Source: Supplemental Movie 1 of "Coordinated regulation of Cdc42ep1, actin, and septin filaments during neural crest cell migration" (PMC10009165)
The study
The authors culture cranial neural crest explants from Xenopus laevis embryos on fibronectin-coated dishes, disturb septin filaments or Cdc42ep1, and test what this does to actin and to cell migration.

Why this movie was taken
It is the control in an actin drug-washout test. Cells were treated for 1 h with 100 nM Latrunculin A, which blocks actin polymerization and promotes filament disassembly; the drug was then washed away and filming followed, with no septin inhibitor. The single grey channel shows actin, probably through GFP-Utrophin, an actin-filament label used for the paper's other live actin imaging (not stated for this movie). Spinning disc confocal, one panel, one frame every 2 min for 1 h (printed clock 0 to 60 min). Scale bar 20 µm.

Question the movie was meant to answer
What happens to actin structures in control neural crest cells after the drug is removed, and over what time?

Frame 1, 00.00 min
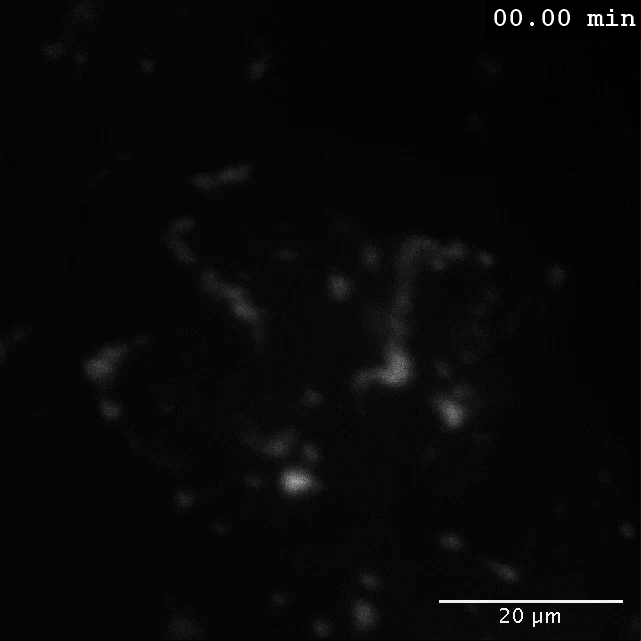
Cranial neural crest cells crawl on fibronectin by continually rebuilding actin: branched networks push out lamellipodia, a contractile cortex holds the cell's shape, and bundles anchored at integrin adhesions carry tension. All of this depends on actin monomers adding to filament ends. Latrunculin A binds monomers and blocks that addition, so filaments that turn over are lost and not replaced. Washing the drug out should free the monomer pool, and this control asks which structures the cells rebuild, where and how fast, when septins are left alone.

At the start of the hour the actin system is collapsed. Filamentous actin, probably reported by GFP-Utrophin, survives only as scattered foci, mostly 1–2 µm across with a few larger and much brighter, and as short, thick, bent strands, the longest running about 15 µm into a dense clump. The cells show no stress fibres, lamellipodia or continuous cortex, and their outlines can hardly be traced. The remnants are probably stable or bundled filaments that resisted the drug, perhaps drawn into clumps by myosin; some strands may mark old cell edges or cell–cell contacts. The faint haze between them could be unbound probe or sparse filaments too fine to resolve, so a dim interior does not prove that no filaments remain.

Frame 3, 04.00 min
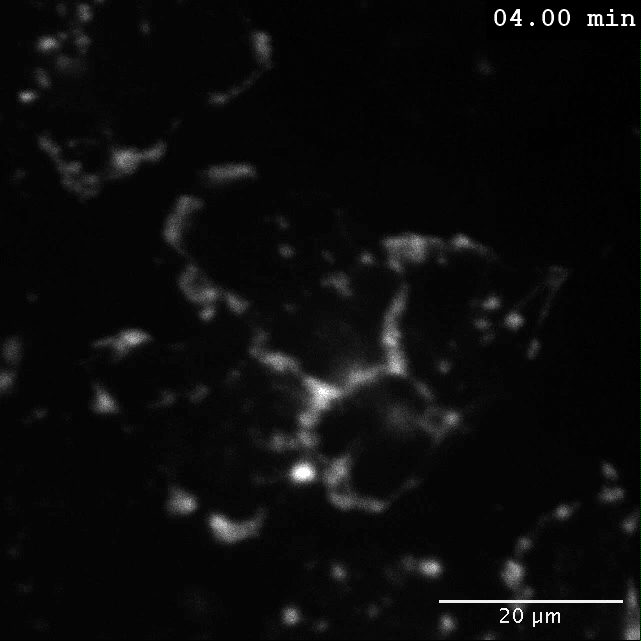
Actin assembly restarts within minutes of washout, and the cells show it first at their borders. By 2 min, short new segments fill gaps between surviving strands. By 4 min these have linked into a branched line about 2 µm thick, with a bright three-way junction where neighbouring cells probably meet. This strengthens the earlier guess that some strands marked cell–cell contacts.

Freed monomers are probably adding to remnant filament ends and to new filaments nucleated at the membrane, where cadherin contacts could recruit Arp2/3 and formins. In other cultured cells, filaments grow from actin nodes left by latrunculin within 2–3 min of washout (PMC5070803). Myosin may also pull fragments together, but F-actin signal across the trio roughly doubles above background by 4 min, which favours net assembly. Actin still looks blurred, as it would with focus above the substrate, so basal fibres could exist unseen and borders may not truly lead.

At free edges, foci give way to arcs and crescents, so the outlines are becoming traceable but still have gaps. Fine bundles converge at one outer corner, perhaps on an adhesion. Interiors hold mostly scattered foci, with no visible broad lamellipodia or long stress fibres yet.

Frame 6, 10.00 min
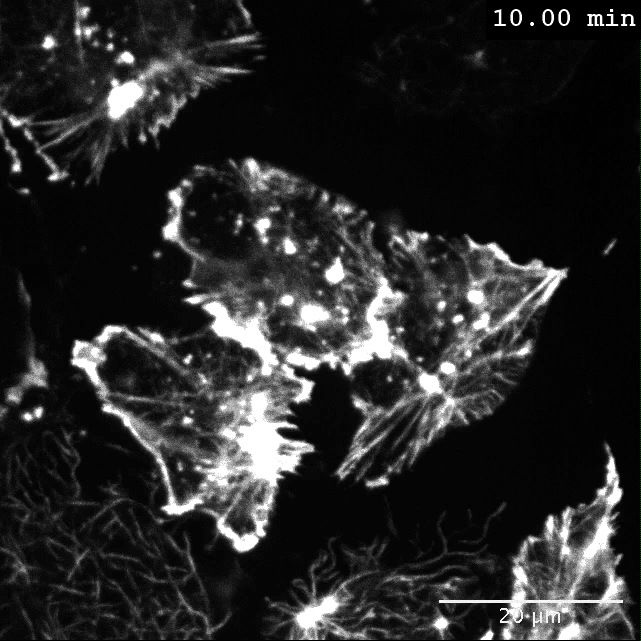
Between 4 and 10 min, the cells complete their borders, and bundled, probably load-bearing actin becomes visible. Most cell–cell contacts are continuous by 6 min, but the upper cell's free edge closes only by 8 min and the lower-left cell's outer rim only by 10. By 8–10 min, straight bundles up to about 13 µm long fan from a bright focus to the edge of one cell, and the bundles at its outer corner thicken, strengthening the idea that they end on an adhesion. Formin-driven elongation and crosslinking probably build them, and myosin II probably straightens them.

Returning tension may also explain why the contact below the three-way junction parts from 6 min, leaving a gap about 5 µm wide between spiky, newly free edges; the upper contacts hold. Some spikes may be retraction fibres.

Neighbouring cells instead grow wavy, loosely arranged filaments, in one case radiating from a clump, so assembly can precede tensioning and alignment. Focus probably also moves toward the substrate, because fine detail sharpens and a particle outside the cells brightens too. Some basal bundles may therefore have formed earlier than they appear, but the gap shows real rearrangement. Bright clumps persist, perhaps as nucleation or myosin-gathered sites.

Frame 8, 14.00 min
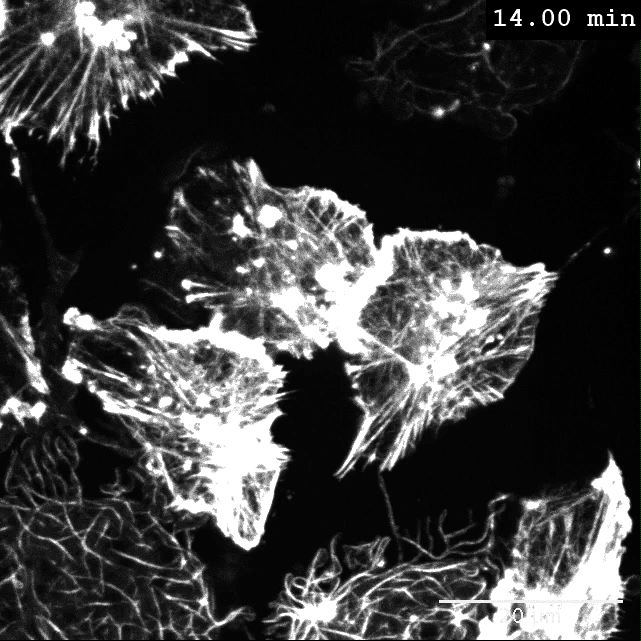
The cells now fill their interiors with actin and couple it to their borders, so the network begins to look like one that could carry force across the cell. Between 10 and 14 min, the dark, foci-dotted interiors gain a fine mesh and crossing bundles. In the right-hand cell of the trio, a straight bundle about 8 µm long comes to link the bright focus to the upper contact, which itself thickens to a band 3–4 µm wide. Tension there probably stabilizes actin at cadherin junctions, though saturation prevents quantifying the gain and a focus change may add to it.

The lower-left cell replaces its thin outer rim with oblique parallel bundles, and its spiky free edge draws back, widening the gap to about 7 µm, consistent with rising contractility. One neighbour straightens its radial bundles.

Other neighbours thicken their filaments, yet these stay wavy and even looped, supporting assembly without much tension. Bright clumps remain, so recovery has not simply consumed them.

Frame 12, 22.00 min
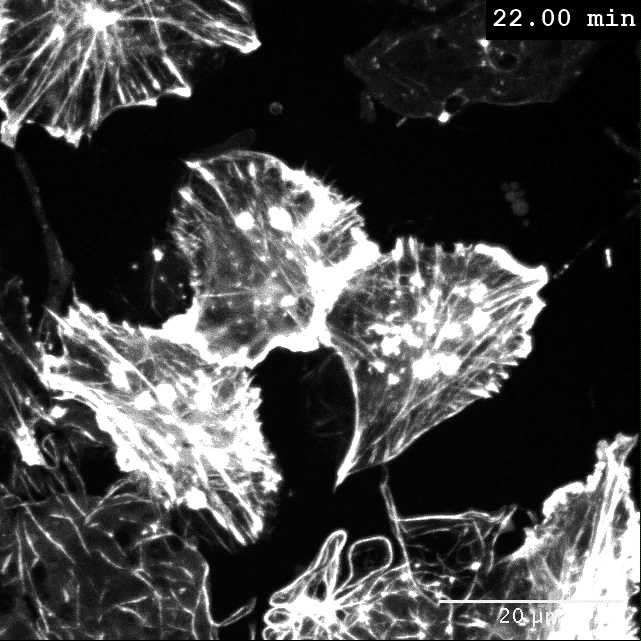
The cells now organise the recovered actin into a contractile architecture, and thin sheets begin to spread beyond it. In the right-hand cell, the ragged edge facing the gap becomes a smooth concave cable by 20–22 min, from the contact to a single pointed tip. In other adherent cells, such arcs balance cortical tension against tension along the edge between fixed adhesions (PMC8391736). The gap widens to about 10 µm by 20 min while the upper contacts hold, and the upper cell builds a thick continuous band along its gap-facing border.

The upper cell pushes fine-meshed sheets between and beyond its radial bundles at 16–18 min, and by 22 the right-hand cell has a faint sheet about 5 µm wide beyond its cable. Both are probably Arp2/3-driven, so protrusion returns alongside contraction.

The bundle joining focus to contact fades by 20 min and is gone by 22, as the focus gives way to separate round clumps, so that link was transient; near-parallel bundles replace it. One neighbour instead gathers its clumps into a single star of fewer, thicker bundles, with scalloped edges between their ends. Myosin II could probably drive both.

Recovery remains uneven. A faint neighbour swaps looped filaments for diffuse signal and an angular outline, whereas another enlarges its loops, perhaps because its filaments elongate without enough anchorage or tension to straighten.

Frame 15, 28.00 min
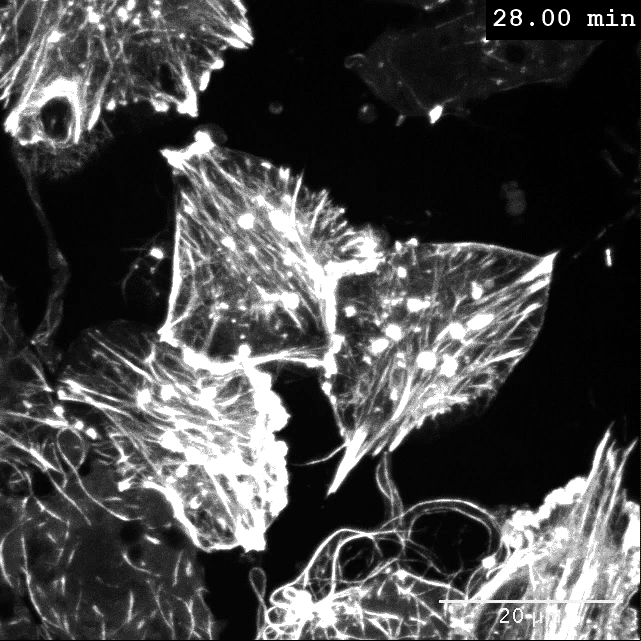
The cells now protrude more broadly, at several edges in turn. The lower-left cell spreads a thin actin sheet into the gap at 24 min, and the upper cell spreads one from its top at 26 min. Both are gone within about 2 min, so they are probably short-lived, Arp2/3-driven lamellipodia; by 28 min fainter sheets edge the lower-left cell's other side and the star-bearing neighbour.

The right-hand cell advances past its concave cable. By 24 min, the zone beyond the cable where a faint sheet lay at 22 holds a denser actin mesh and bulges into the gap, while a curved bundle, probably the old cable, remains just inside the new edge. The gap narrows from about 10 to 4–6 µm. Protrusion can therefore override a cable before the cable is lost, although easing tension may help. The lower-left cell's edge there becomes lobed, perhaps by blebbing or ruffling.

Contractile order still grows in the upper cell, where near-parallel bundles link an outer corner toward the right-hand contact and a taut cable replaces its ragged free edge. The neighbour's star disperses, so it was a transient organiser; an actin ring around a dark space, perhaps a vacuole, appears by 28 min. Elsewhere, loops lengthen without straightening.

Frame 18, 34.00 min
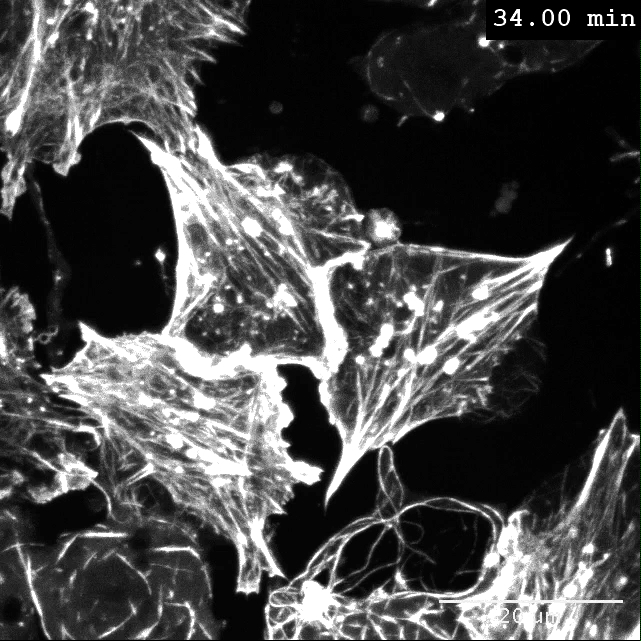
The cells now alternate protrusion and contraction around their edges, as cells with working actin turnover do. On the upper cell's outer side, a rounded sheet is out at 30 min, drawn back to a bright ragged edge at 32, and out again at 34. Its opposite cable gives way to a thin sheet at 32 and is taut again at 34. The right-hand cell puts out sheets in turn into the gap, along its top and along its lower edge, probably Arp2/3-driven and withdrawn by myosin. Sampling every 2 min could miss faster cycles.

Tension-bearing structures outlast these sheets: the upper contacts hold and thicken, and the right-hand cell re-forms a gap-facing cable by 32 min. The lower-left cell's dense actin shifts to its far side at 32, then spreads evenly.

The former star-bearing neighbour meets the upper cell's tip by 32–34 min, with a concave arc beside the new contact. Its actin ring vanished by 30 min, weakening the vacuole idea. The loop-forming cell still lacks straight bundles.

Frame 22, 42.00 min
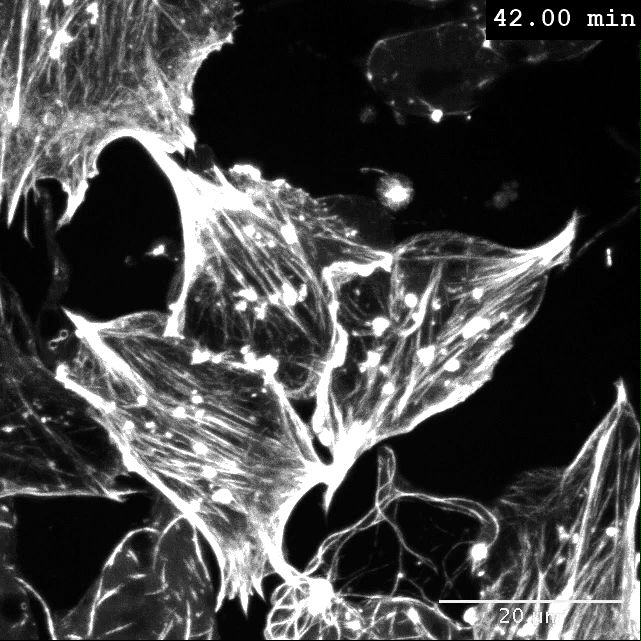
The cells now narrow the gap that opened at 6 min, using protrusion to reach each other and contraction to consolidate the meeting point. The lower-left cell replaces its lobed edge with a smooth sheet by 36 min, and its corner meets the right-hand cell's tip by 38 min as the edge draws into a concave cable. The right-hand cell then spreads a sheet into the gap at 40 min. By 42 min its edge there is a thick band again, while a rounded sheet, apparently from the upper cell, covers the top of the gap; only a small opening and slit remain. Thick bundles from both cells converge on the meeting point, so it probably bears load, perhaps through cadherins; overlap without adhesion is possible. A concave arc below runs to a second meeting, where the lower-left cell's lower tip reaches the loop-forming cell's clump by 38 min.

Near-parallel bundles now cross the lower-left cell toward the gap-side meeting point. Its older contact with the upper cell thins from a thick band to a line, then beads, although the cells stay apposed. Junctional actin is therefore still adjustable, perhaps as tension shifts to the new contact. The loop-forming cell keeps its slack loops, so recovery remains uneven.

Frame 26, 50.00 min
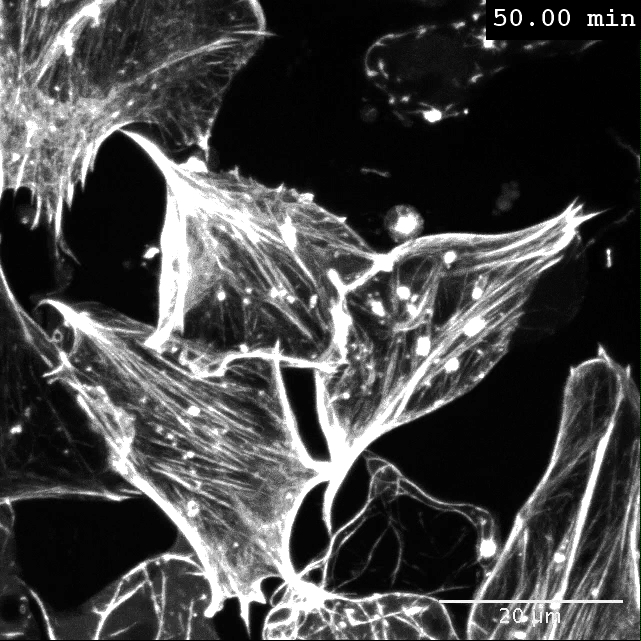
The cells keep their corner anchorage while the contact edges between corners open and close. The gap reopens by 44 min, narrows as the lower-left cell spreads a sheet at 46, fills at 48, probably with a sheet from the right-hand cell, then reopens as a straight-sided gap 2–3 µm wide at 50. The meeting point holds throughout, so it is probably a true adhesion.

The contact between the upper and lower-left cells rebuilds a thick band at 44 and thins again by 50. Its fluctuation with the meeting point still intact weakens the idea of a lasting tension transfer.

The upper cell's outer edge is spread at 44 and 48 and ragged at 46 and 50, suggesting Arp2/3 protrusion and myosin retraction cycling about every 4 min, though sampling could alias a faster rhythm. The former star-bearing neighbour does the opposite, with a broad sheet at 46, spikes at 48 and a sheet again at 50, so the two cells do not cycle together. Their contact shrinks from a broad front to the upper cell's tip by 46. The right-hand cell also spreads a sheet along its lower edge at 46 and withdraws it by 48.

Clumps in the upper cell become fewer, perhaps through disassembly or incorporation, while parallel bundles persist. The loop-forming cell still lacks straight bundles.

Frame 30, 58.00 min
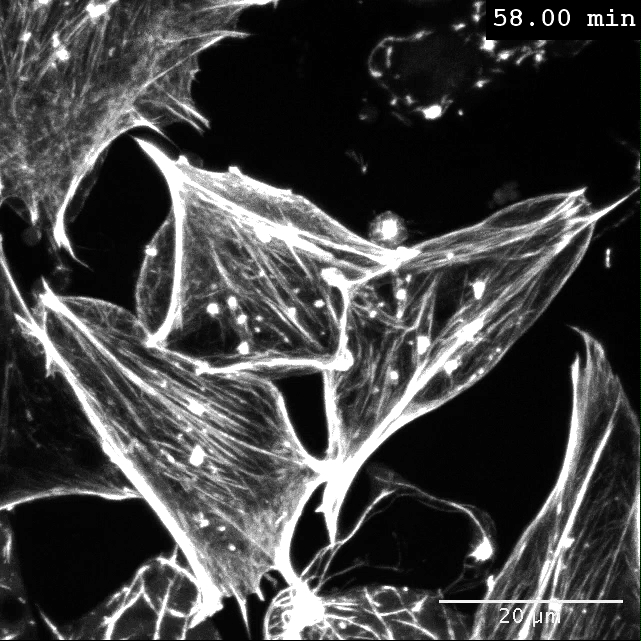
The cells now run protrusion alongside standing tension-bearing actin. The upper cell's outer edge balloons into a sheet of fine mesh at 52 min, collapses to a dense ragged rim at 54, and is left by 56–58 with thick bundles parallel to the edge behind a smaller sheet. Retraction thus probably compacts Arp2/3-built actin into myosin-rich arcs, as transverse arcs arise from lamellipodial actin in other cells (PMC4714978), though new assembly could contribute. At 54–56 these bundles line up through the contact with a thick cable on the right-hand cell's upper edge, forming one arc across both cells; by 58 the right-hand part loosens into thinner bundles behind a sheet. At 54 and 58 the upper cell spreads a sheet beyond its opposite cable without losing it, so protrusion need not dissolve the cable.

The right-hand cell fills most of the gap with a sheet at 54, probably with a small lobe from the upper cell, and both clear by 56; the meeting point holds. The lower-left cell straightens its ruffled outer rim into a cable, and its contact with the upper cell becomes a straight thick band, consistent with renewed tension. The neighbour's broad sheet is gone by 52, and its contact with the upper cell's tip appears to part by 58.

Recovery remains incomplete: the loop-forming cell loses fine filaments without gaining straight bundles, and one neighbour still shows mainly peripheral foci.

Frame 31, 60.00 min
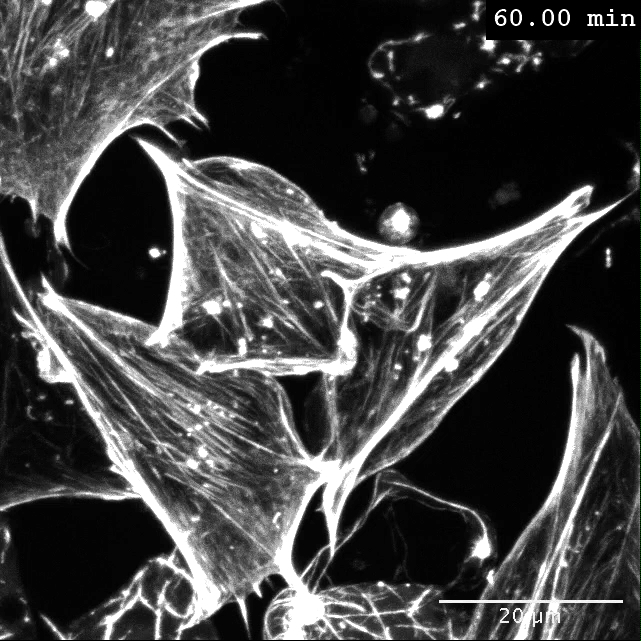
The cells end the hour with protrusion and tension-bearing actin both active and quickly exchangeable. At its free upper edge, the right-hand cell replaces loose bundles and a thin sheet with one thick concave cable by 60 min, restoring the arrangement it had at 54–56. This cable meets the upper cell's edge bundles at their contact, forming an arc of about 55 µm from tip to tip, so the junction probably transmits myosin-driven tension between cells. Meanwhile its gap-facing cable thins as a faint sheet enters the gap, and another sheet spreads along its lower edge.

The upper cell withdraws the sheet beyond its opposite cable, which stays taut, and extends a new one near its outer corner. The lower-left cell's largest clump gives way to smaller foci, perhaps by fragmentation.

Visible recovery therefore runs from borders within minutes, to bundles by 8–10 min, to thin sheets from 16–18 min that later come and go every few minutes. It remains uneven: one neighbour still has mainly peripheral foci, perhaps from damage or slower drug release.

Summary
Neural crest cells hold their shape and move by balancing actin assembly, myosin-driven tension and anchorage. At 0 min, just after latrunculin washout, F-actin survived only as foci and bent strands. Freed monomers probably then added to remnants and to new filaments: borders relinked from 4 min and free edges closed by 8–10 min, straight bundles fanned out by 8–10 min, and meshes filled interiors by 14 min. Returning tension probably helped part one contact from 6 min and form concave cables by 20–22 min. Thin sheets, probably Arp2/3-driven lamellipodia, appeared from 16–18 min and then came and went within minutes. Cells met across the gap at a corner by 38 min. That corner held while the edges above it repeatedly opened and narrowed, leaving a gap at 60 min. The trio ended with long cables, near-parallel bundles and active sheets. Some neighbours kept looped or webbed actin, and one mainly peripheral foci.

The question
After drug removal, most control cells show actin returning in order: borders from 4 min, straight bundles by about 10 min, interior networks by 14 min, thin sheets from 16–18 min and concave contractile cables by about 20 min. Displayed F-actin signal rises steeply to about 14–16 min and then nearly levels off, also in a dim neighbour, so later change is mainly remodelling. The frames at 0, 4, 10, 14, 18, 22 and 60 min show this best. The sequence is clear for the central trio from about 12 min. Before that, focus probably moved toward the substrate, so the early rise is partly optical and basal bundles may have formed earlier than they appear. The question is only partly answered: no pre-drug frame defines full recovery, neighbours differ, and saturation hides absolute gain. An untreated cell in Supplemental Movie 7 has long straight bundles, concave edges and few clumps, which the trio approaches by 60 min. Whether septins are needed requires comparing many cells with the inhibitor.

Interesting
1. Some neighbours form wavy or looped filaments while the trio builds straight bundles (14–28 min). Assembly may outpace anchorage or myosin tension there. The difference is clear, the cause uncertain. Imaging myosin light chain and paxillin during washout, or inhibiting ROCK in the trio, would test it.

2. The corner contact formed by 38 min holds while the neighbouring edges part, and at 54–56 and again at 60 min an arc, about 55 µm long at 60, spans two cells. Corners may carry tension between cells. I am fairly confident of the persistence, less of the mechanics. Laser-cutting the arc and measuring recoil, with labelled cadherin, would test both.

3. Actin foci and a star gather bundles, then disperse (the focus by 22 min, the star by 28 min). Latrunculin-resistant clumps may be temporary nucleation or myosin-gathering sites. In other cultured cells, asters grow from such nodes after washout and their centres vanish as parallel bundles form (PMC5070803). It stays speculative here, since many clumps persist. Labelled monomer incorporation, with formin or myosin inhibition, could distinguish these.

